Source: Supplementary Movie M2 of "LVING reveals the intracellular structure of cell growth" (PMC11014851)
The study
The authors use label-free quantitative phase imaging, which measures dry mass, together with intracellular velocity tracking to map where mass is gained or lost inside single living human cells, during the cell cycle, under drugs and during starvation.

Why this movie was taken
It belongs to the cell cycle experiments on untreated cells carrying FUCCI markers. From the order in the text these are probably MCF7 cells (M1 then being RPE cells), but the caption does not say so. Left: cell image in grey (apparently the phase/dry mass image) with the growth-rate map overlaid; red is mass gain, blue is mass loss, colour bar -3 to 3 x10^-3 (units not printed; pg/h per control volume in the paper's figures). Right: FUCCI fluorescence of the same field; red nuclei indicate G1, yellow S, green G2. Maps are computed over overlapping 2-h windows. The printed clock runs from 0 to 14 hr. 100x objective; scale bar 10 µm.

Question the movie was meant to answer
Where in the cell is mass gained or lost, and does this pattern change as the cell moves through the cell cycle?

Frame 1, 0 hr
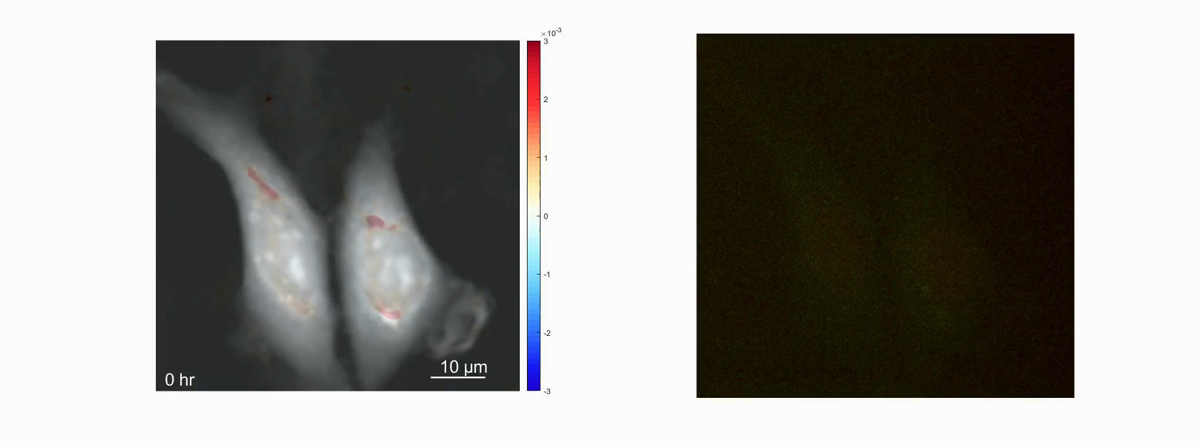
Two adherent human cells lie side by side, each a spindle with one oval nucleus. Their dry mass, mostly protein with RNA and lipid, gives the grey contrast, so the thick centre looks dense and the tapering processes thin; the compact dense bodies within the nuclei are probably nucleoli, where ribosomes are assembled. A growing cell makes most of its protein on cytoplasmic and ER-bound ribosomes, then moves it to the nucleus and periphery while degradation removes material elsewhere. The growth map tries to separate local net gain or loss from such transport, and the experiment asks whether that pattern shifts as the cycle advances.

At present both cells gain mass near the nucleus: in the first cell, whose long process runs up and outward, one strong patch caps the upper nuclear end, while its neighbour, with a curled ruffle at its outer side, carries caps at both ends. Weaker gain follows the nuclear margins, with no obvious loss. Perinuclear ER and Golgi could explain this, though a slight nuclear shift not fully corrected by the tracking could also leave such caps.

The Cdt1 reporter is very faint but already concentrated in both nuclei, whereas the geminin channel gives only a haze through each cell body, little brighter over the nucleus than beside it. Both cells therefore fit G1, when APC/C-Cdh1 destroys the geminin reporter [PMC10958192]. The dim Cdt1 signal may mean early G1 or simply weak expression. The two may be sisters, but nothing here shows it.

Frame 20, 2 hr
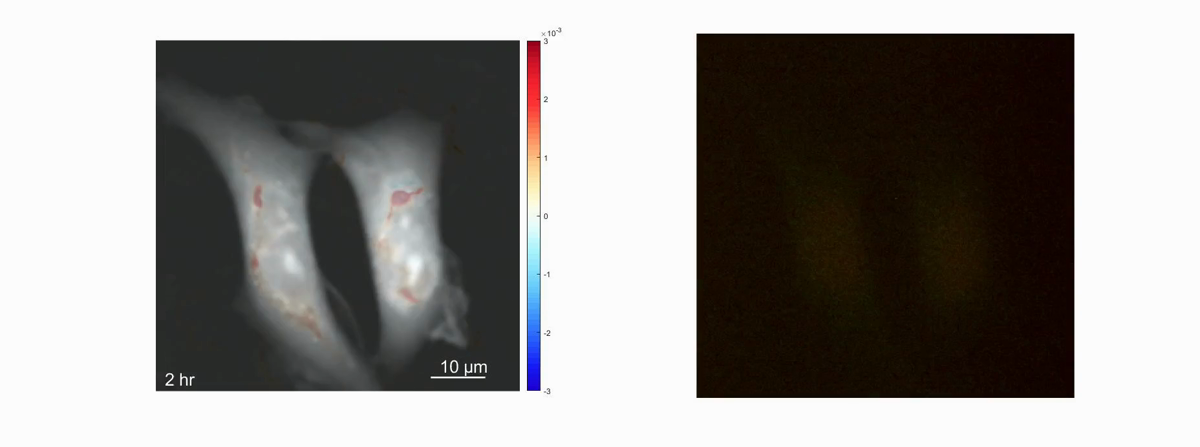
Both cells remodel their edges while their strongest mass gain stays around the nucleus. Thin ruffles spread between the cells by 1 hr, and by 2 hr the cells meet through a slender bridge at one end while their bodies draw apart, opening a lens-shaped gap. Actin polymerization probably drives the ruffles and actomyosin tension the reshaping; whether cadherin junctions hold the bridge cannot be seen.

The protrusions show almost no net gain, though sheets this thin carry little dry mass. The neighbour keeps its caps at both nuclear ends, whereas the first cell's gain breaks into patches along the outer nuclear side and toward its lower end. Persistence fits continued perinuclear synthesis or delivery, but faint loss now flanks the neighbour's upper cap, so local redistribution or imperfect motion correction may contribute.

The Cdt1 reporter strengthens in both nuclei and stays compact there, while the geminin signal remains mostly a cell-wide haze, about 1.8 times as bright over the nucleus as in nearby cytoplasm at 1 hr and 2.5 times by 2 hr. Both cells are therefore in G1, and the beginning nuclear excess of the geminin reporter suggests they are nearing S phase.

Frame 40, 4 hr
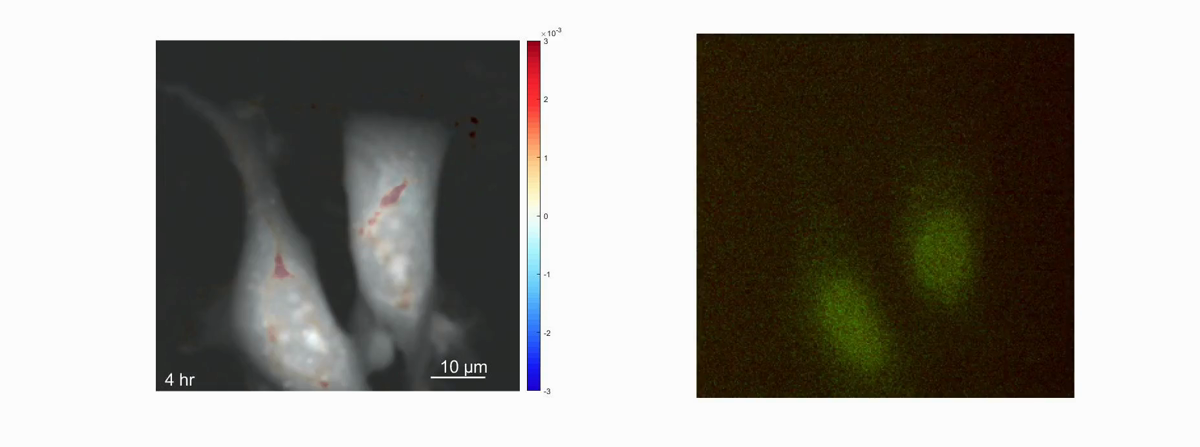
Both cells leave G1 together while breaking contact and polarizing in opposite directions. By 3 hr the Cdt1 and geminin reporters are about equally bright in each nucleus, and by 4 hr geminin gives roughly two thirds of the nuclear signal. The background also brightens, so display scaling exaggerates the rise, but the geminin reporter also becomes concentrated in the nucleus, from 2.5 to about 4.5 times the nearby cytoplasm, which a simple change of gain would not produce. APC/C-Cdh1 has therefore probably shut off and S phase begun, and the synchrony would suit sisters.

By 3 hr their bridge has parted, leaving a ruffled, bleb-like lobe on the neighbour that is gone by 4 hr. The first cell's body and nucleus then shift downward, the nucleus by about 13 µm, as its upper process thins into a tail; the neighbour shifts upward behind a broad edge as its lower end narrows. Actomyosin contraction probably pulls in these rears, perhaps with contact inhibition of locomotion.

Mass gain stays perinuclear, concentrating at the upper nuclear pole in both cells. That pole faces the tail in one cell and the broad edge in the other, so gain does not simply follow the direction of movement.

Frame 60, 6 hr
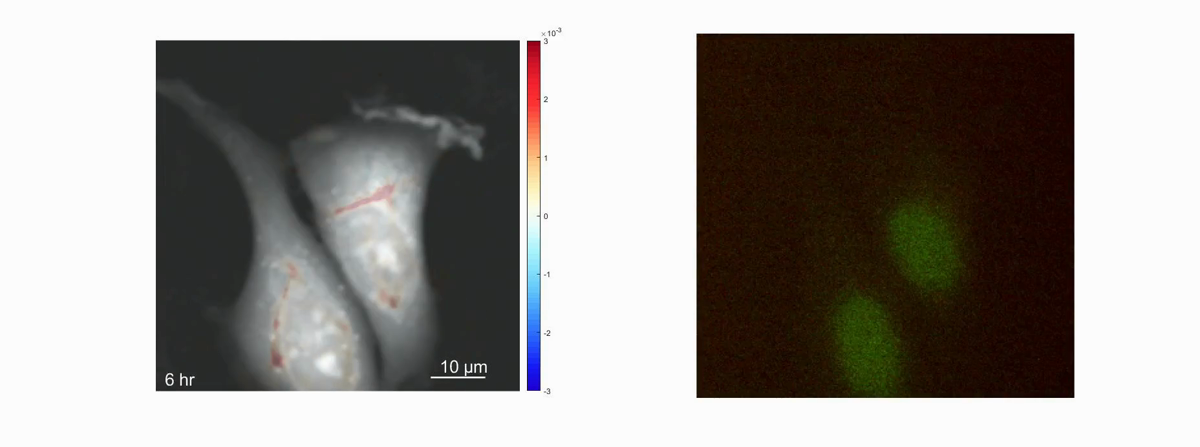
Both cells now lie alongside each other, their bodies separated by a narrow gap, and keep gaining mass around their nuclei. By 5 hr the neighbour extends a faint sheet toward the first cell's long process; by 6 hr its body leans that way and its broad edge carries a dense, folded ruffle, probably actin-rich membrane folding back where adhesion is weak. Despite this activity, the ruffle shows no clear net gain.

The neighbour's patchy upper cap joins into a band just outside its nucleus, with a small patch at the opposite pole, while the first cell's cap fades and gain spreads down the outer nuclear flank. Local ER-bound synthesis or organelle delivery could do this, though residual nuclear motion remains possible.

Both nuclei keep the geminin reporter while losing the Cdt1 reporter, whose share of the nuclear signal falls from about a third at 4 hr to a fifth at 5 hr and 15% at 6 hr. The Cdt1 reporter is probably being degraded as S phase proceeds, taking the cells toward late S or G2. The geminin channel and background brighten at 5 hr and dim by 6 hr together, so that rise and fall is probably display scaling rather than geminin turnover.

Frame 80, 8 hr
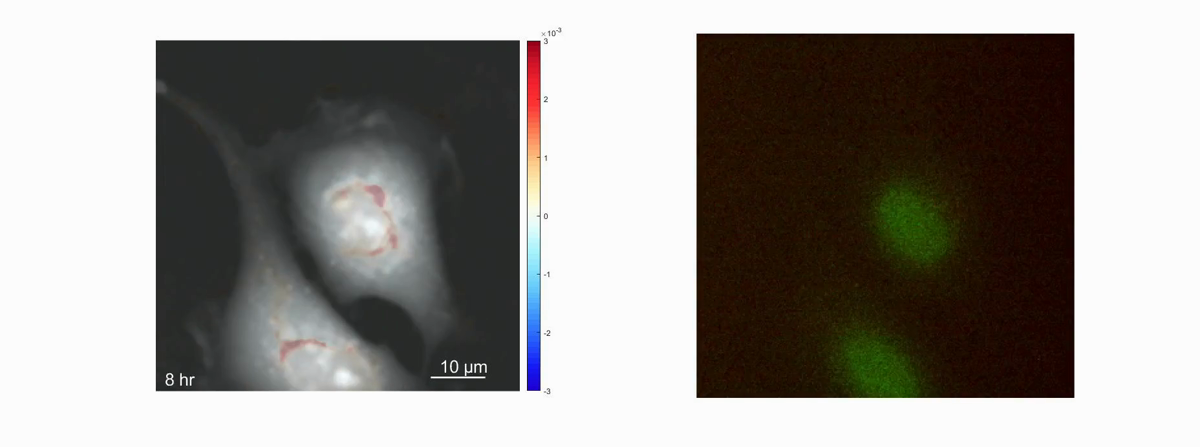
Both cells keep gaining mass around their nuclei while the neighbour rapidly reshapes. By 7 hr its broad edge has drawn in, leaving a narrow column with a bleb-like lobe; by 8 hr its body is wide again, bordered by a thin, faintly ruffled sheet. Alternating actomyosin contraction and actin-driven spreading probably does this. Its visible nucleolus and persistent sheet argue against mitotic rounding.

The neighbour's band of gain, still above the nucleus at 7 hr, becomes a broken ring around much of the nuclear margin by 8 hr. In the first cell, gain leaves the outer flank for the upper nuclear pole as the nucleus shifts downward. Perinuclear ER could supply both, but this moving, tilting nucleus makes tracking error plausible, and at 7 hr faint loss lies just beyond the first cell's patch.

Both nuclei look dim at 7 hr and bright again at 8 hr, but the geminin reporter stays nuclear, nearly six times the nearby cytoplasm even in the dim frame, so this is display scaling rather than a phase change. By 8 hr the Cdt1 reporter gives less than a tenth of the nuclear signal, which fits G2, or late S since geminin reporters mark S, G2 and M [PMC10958192].

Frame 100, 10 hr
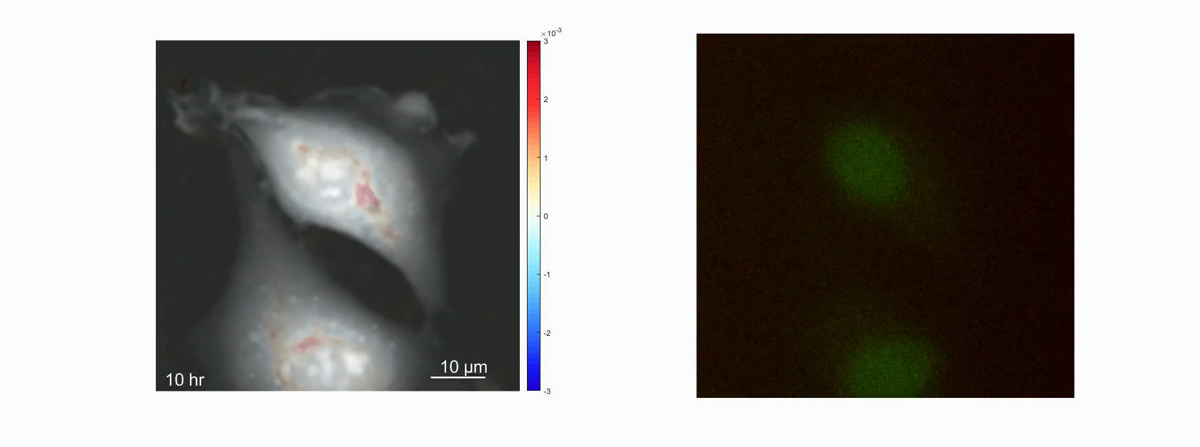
Both cells keep gaining mass beside their nuclei while exchanging retraction and spreading. By 9 hr the first cell's long process has thinned to a beaded tail amid ruffles, and the neighbour is broad and flat; by 10 hr the first cell has spread a wide sheet back up to the neighbour, whose body has drawn into a dense spindle with a ruffled edge and one bleb-like lobe. Actomyosin contraction probably piles cytoplasm into a thicker body, raising its dry mass per area without adding any mass.

The neighbour's ring of gain contracts to one nuclear flank, then to a compact patch with weaker gain trailing down the adjoining cytoplasm. This patch lies behind the shifted nucleus, with no clear loss ahead, so simple nuclear displacement explains it less well; local synthesis or organelle clustering is possible. The first cell's cap nearly fades, then returns as a smaller patch.

Both nuclei retain the geminin reporter, dimming along with the background, so the cells probably remain in S/G2.

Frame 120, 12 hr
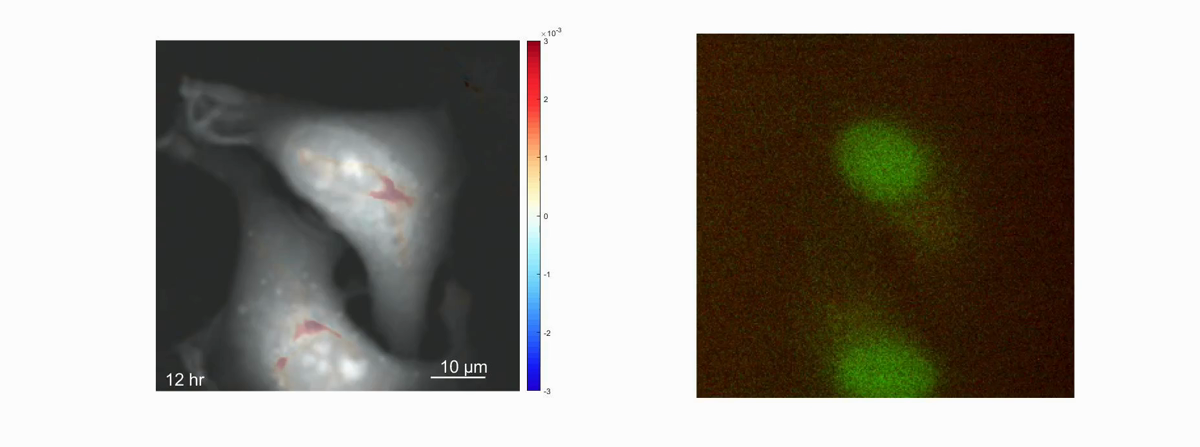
Both cells flatten against each other while their mass gain stays at one pole of each nucleus. By 11 hr the neighbour has lost its bleb-like lobe and spread a broad sheet along its outer side, as the gap between the bodies closes to a slit; by 12 hr small openings remain, crossed by a thin strand, and a looped ruffle stands at the neighbour's upper corner. Actin-driven spreading probably outweighs contraction here.

The neighbour's patch lengthens along its cytoplasm, then branches, still just outside the lower nuclear pole. The first cell's patch widens over its upper pole, and a second appears on its outer flank. Persistence across largely separate 2-h windows, despite the spreading, favours a stable growth site over chance tracking error. Faint mixed fluorescence beside both nuclei roughly overlaps these sites, perhaps autofluorescence from clustered organelles.

The geminin reporter remains nuclear; its 12-hr brightening accompanies the background, so it supports continued S/G2, with no mitotic rounding, rather than fresh accumulation.

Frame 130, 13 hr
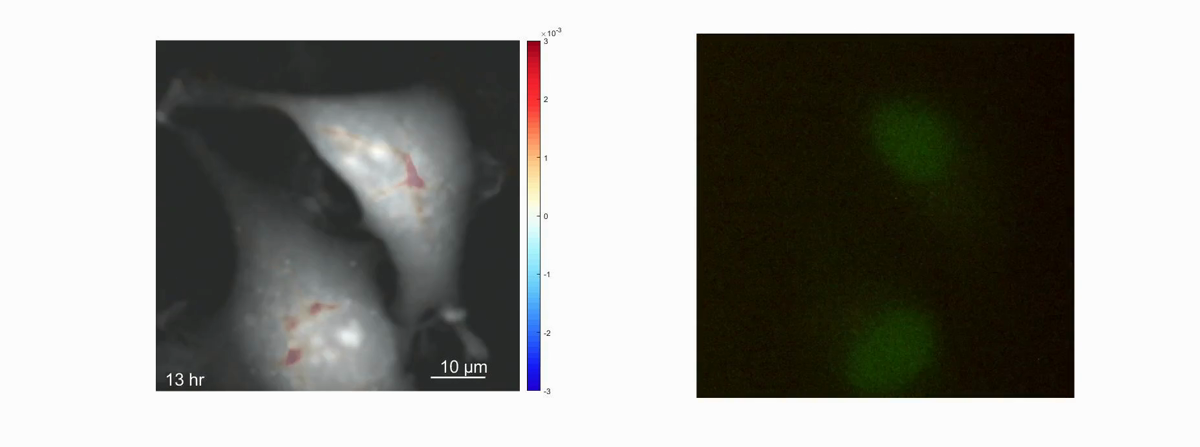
Both cells pull their bodies apart while their main sites of mass gain travel with their nuclei. The neighbour's inner edge draws in to a taut, concave border, and its lower end shortens to a dense knob on a thin strand, probably a retraction fibre still stuck to the dish. The looped ruffle is gone, and the gap reopens between two thin processes that converge near the same corner. Actomyosin contraction now probably outweighs spreading along these edges, while small ruffles persist on the neighbour's outer side.

The neighbour's patch stays at the lower nuclear pole although the nucleus shifts several micrometres, with weak branches along and below it. The first cell keeps its upper and outer-flank patches as its nucleus moves upward. Perinuclear ER or Golgi could explain this, but these maps share half their window with 12 hr, and the first cell's upper patch lies ahead of its moving nucleus, so tracking error remains possible there.

The geminin reporter stays nuclear, dimming with the background, so S/G2 still fits.

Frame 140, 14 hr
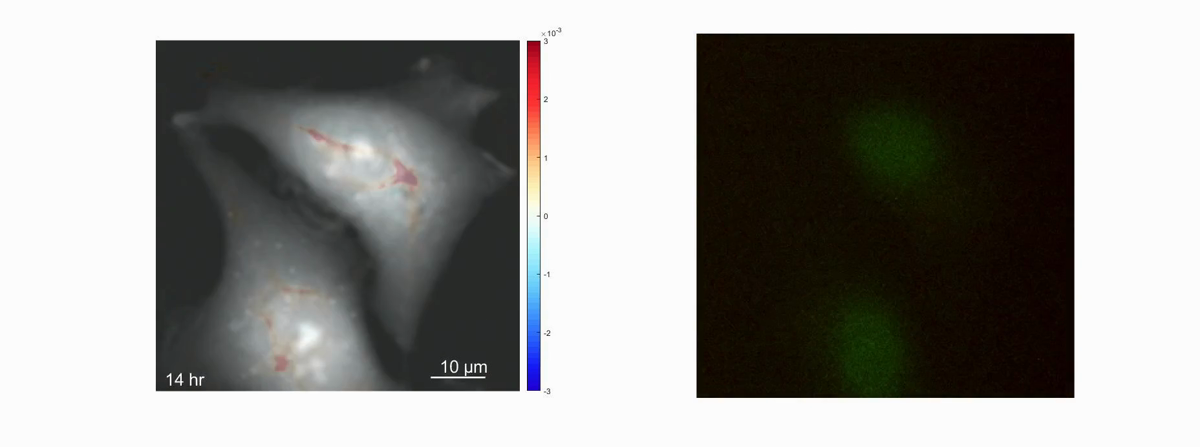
Both cells spread toward each other again while gaining mass on opposite sides of their nuclei. The neighbour pushes thin, ruffled sheets from its outer corners and extends its lower end into a long taper where the knob and strand had been, and the gap narrows to a slit with small ruffles. Actin-driven protrusion probably now outweighs contraction.

Both nuclei move roughly 4-6 µm, and the first cell's appears to turn. The neighbour's strong lower patch moves only about 2 µm, so it may be anchored in cytoplasm, perhaps near Golgi or centrosome, whereas the first cell's flank patch moves about 4 µm, nearly as far as its nucleus. The neighbour's strip of gain along its upper nuclear margin strengthens while the patch behind persists, which simple nuclear displacement would not easily produce. The first cell's upper patch thins to an arc, while its flank patch keeps its size.

The geminin reporter remains nuclear but dim, with almost no Cdt1 reporter and no division. Perinuclear gain, present while both cells were in G1, therefore persists through S into probable G2.

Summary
A growing cell makes protein throughout its ribosome-rich cytoplasm, then moves it between the nucleus, organelles and periphery while degradation removes material. Dry-mass imaging sees the net result, and motion correction tries to separate it from transport. Two neighbours, perhaps sisters, passed from G1 through S into probable G2 and gained mass mainly beside their nuclei throughout. At 0 hr gain capped the nuclear poles; by 4 hr both cells, having parted, concentrated it at the upper pole. The neighbour formed a broken perinuclear ring at 8 hr, then a branched patch outside the lower nuclear pole at 12 hr, which persisted at 14 hr beside a strengthened strip along its upper margin. The first cell kept shifting patches at its pole and flank. Their edges meanwhile ruffled, retracted and spread repeatedly, probably through actin assembly and actomyosin contraction, with little net gain. The Cdt1 reporter was faint but nuclear at 0-2 hr, matched by nuclear geminin reporter at 3 hr, outshone by it at 4-5 hr and largely lost from 6 hr. Neither cell divided.

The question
The movie answers partly. Where: gain was perinuclear in both cells in every map, while protrusions gained little and loss was limited to faint areas flanking some gain patches. Weak loss spread through the cytoplasm could stay below visibility. Small gain patches on empty substrate, as at 0 and 4 hr, show that isolated spots can be false, and nuclear motion may create some caps. With the cycle: the perinuclear site held from G1 (0-2 hr) through S (about 3-5 hr) into late S or G2 (6-14 hr). Its form changed from caps to a band, a ring in one cell (8 hr) and asymmetric patches (12, 14 hr). Strong gain covered somewhat less area in G1, about 35-60 µm² for the two cells against 50-90 µm² later, but the ranges overlap and part of one cell left the field. Shape and nuclear position changed too, neighbouring maps share data, and there are only two cells, so no phase dependence is established. No mitosis was filmed.

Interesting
First, the neighbour's main gain patch moved about 2 µm while its nucleus moved 4-5 µm between 13 and 14 hr, and gain sites in both cells adjoined or partly overlapped faint non-nuclear fluorescence at 12 hr. Gain may centre on the Golgi, centrosome or clustered lysosomes. Confidence is low, because the first cell's flank patch moved nearly as far as its nucleus; image organelle markers alongside mass, and disperse the Golgi or depolymerize microtubules.

Second, both cells protruded and retracted for hours without matching peripheral gain. Spreading may mostly redistribute existing mass rather than require local synthesis. I am moderately confident of the mismatch, less of its cause, because thin sheets carry little mass. Pulse-label new protein during protrusion, and compare maps after Arp2/3 or myosin inhibition.

Third, both nuclei switched from Cdt1 to geminin reporter within about the same hour. Brightness followed the display, but geminin also rose from about 1.4 to 7 times the nearby cytoplasm between 0 and 6 hr, so I am confident of the phase change. Related human cancer cells have correlated cycle durations [PMC7018508], so these may be sisters, but confidence in that is low because two cells can coincide by chance. Film from the preceding division to the next with fixed exposure and display scaling, add a PCNA marker for S phase, and compare sisters with unrelated neighbours.

